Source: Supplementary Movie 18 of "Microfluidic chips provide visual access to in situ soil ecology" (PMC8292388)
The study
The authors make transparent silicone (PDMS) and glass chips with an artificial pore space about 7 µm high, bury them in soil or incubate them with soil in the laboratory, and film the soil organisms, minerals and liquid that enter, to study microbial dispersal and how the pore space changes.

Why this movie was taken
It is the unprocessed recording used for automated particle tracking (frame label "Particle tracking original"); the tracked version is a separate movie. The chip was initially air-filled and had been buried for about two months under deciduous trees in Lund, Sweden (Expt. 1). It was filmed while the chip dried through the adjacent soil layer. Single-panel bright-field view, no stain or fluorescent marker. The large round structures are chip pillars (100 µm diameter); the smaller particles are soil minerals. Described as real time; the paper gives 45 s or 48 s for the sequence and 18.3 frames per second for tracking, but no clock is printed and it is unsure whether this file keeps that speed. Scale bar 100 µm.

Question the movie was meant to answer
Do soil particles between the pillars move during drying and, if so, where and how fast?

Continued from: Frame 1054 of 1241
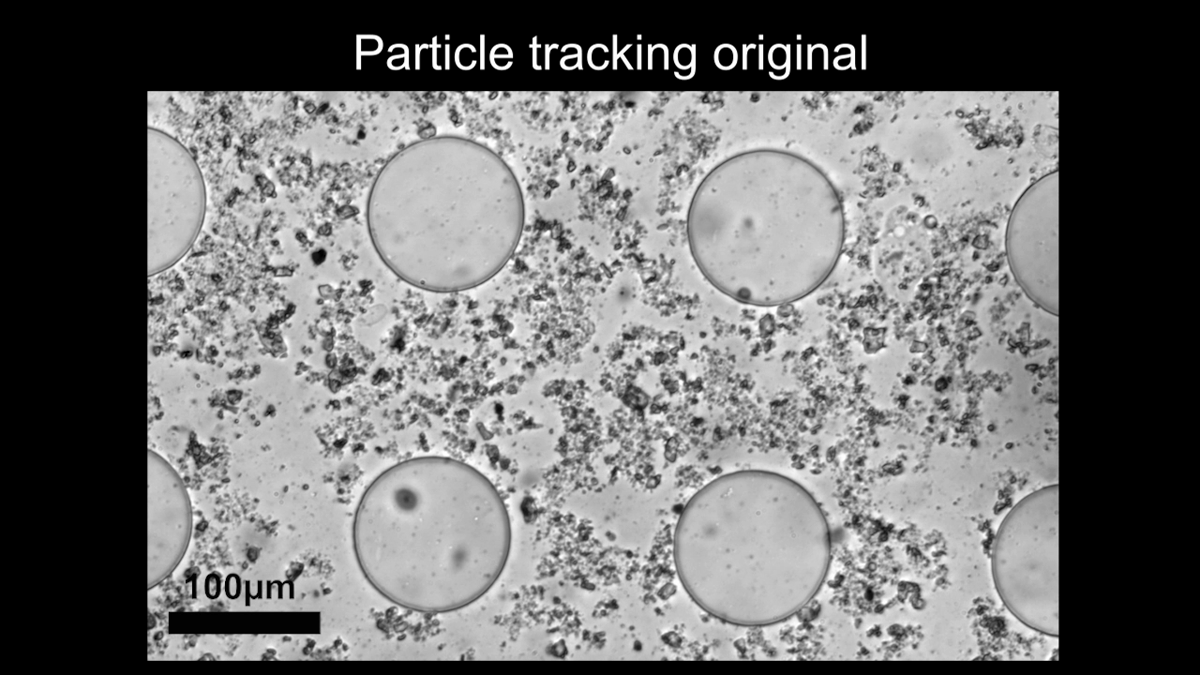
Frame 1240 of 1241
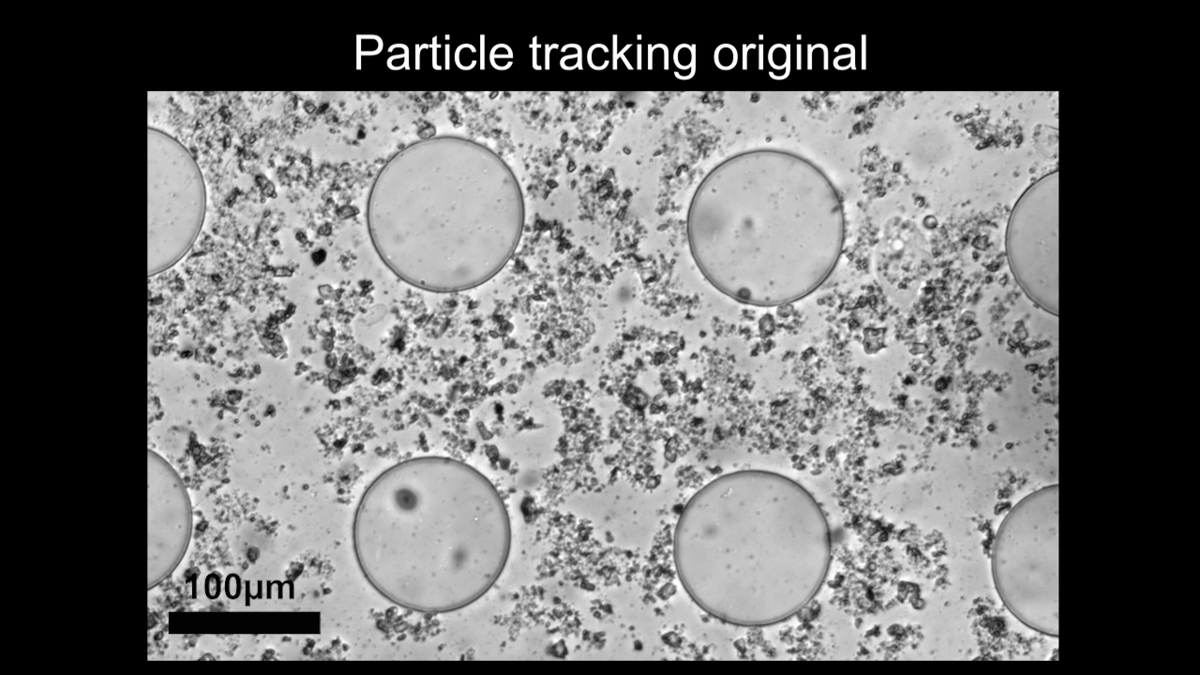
The probable amoeba is still moving along the passage between the two upper right pillars. Over about 7.5 s its bright vacuole moves about 9 µm farther in the same direction, slightly over 1 µm/s. The lower end of the transparent body tapers between the grains below, and its upper margin draws in by a similar distance, while the rounded neighbour stays put. Forward extension with rear withdrawal fits crawling, probably driven by actin and myosin. The vacuole looks larger and brighter, with smaller clear ones beside it, but shows no emptying. If it is contractile, it may be filling, though that remains open.

The water also keeps moving to the end. Specks run down the lower right channel and along the uppermost passage as fast as at the start, and occasional coarse grains travel with them, while about 97 % of the framework stays within a micrometre.

No air–water front ever crossed the field. The movie therefore shows sustained transport through pores that remain wet, without testing grain attachment against a passing meniscus.

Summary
Pore water flows from the first frame to the last through a slit-like, water-filled soil pore space, carrying loose particles along fixed routes around a mostly immobile mineral framework, while a probable amoeba crawls among the grains. Times assume about 50 s in all, which repeated pictures in the file and the paper's 45–48 s both support; speeds scale with that.

In each interval sampled, 95–97 % of grain patches moved less than a micrometre. Coarse grains let go singly. One was carried along the uppermost passage, caught on a clump above the upper right-central pillar near frame 121, rolled over it and left by frame 175. A group above the lower left-central pillar slid about 7 µm (frames 187–220) and about 12 µm (304–343), then lodged. A round grain left the group below the upper right-edge pillar near frame 350 and travelled over 200 µm, out of the field by about 590. Adhesion, wedging or slime probably held the rest. There was no quiet phase.

The amoeba's vacuole moved about 40 µm in all and never emptied.

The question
Yes, particles move, and mainly along open passages. The strongest stream runs down the channel between the two lower right pillars, at roughly 40–130 µm/s with the fastest near 200 µm/s in the throat. A second runs from the uppermost passage around the upper right-central pillar and past the right flank of the lower left-central one, at 20–80 µm/s. The left side is slower, about 10–15 µm/s. The authors' tracked version outlines the same main routes. Within each route the direction is constant and speeds show no clear trend over the movie. Coarse grains go at about 20–65 µm/s, often with halts. Very fast specks are easily lost, so typical speeds are approximate. The movie does not show that drying caused the flow: there is no wet control and no visible meniscus, so suction from the drying soil remains the likely explanation.

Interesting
1. A probable amoeba, about 40 by 65 µm, crawls at 0.8–1 µm/s in a slit about 7 µm high, with granules streaming inside it at 3–5 µm/s. It pushes grains ahead and drew one about 15 µm before leaving it behind, making its surroundings one of the most rearranged parts of the framework. Protists may thus rebuild pores that water alone leaves fixed. I am confident it is a living cell, less so of its identity. A membrane dye and single-cell 18S sequencing would test this, and following it until the pore drains would show whether it encysts.

2. When the coarse group lodged beside the lower left-central pillar, specks stopped using the pillar-side gap (9 of 23 followed before frame 229, 3 of 76 after frame 346), yet as many crossed the pocket overall, roughly 7–11 per 100 frames. A lodged grain seems to divert flow without clogging the route. Confidence is moderate, because the counts are small. Tracer beads and labelled bacteria, filmed with and without a placed grain, would test whether microbes are diverted too.

3. The rounded body beside the amoeba never moves, and a faint thin-walled oval persists below the upper left-central pillar. Either could be a cyst, an empty shell or a mineral; confidence is low. Cellulose or chitin stains and rewetting to look for hatching would help.

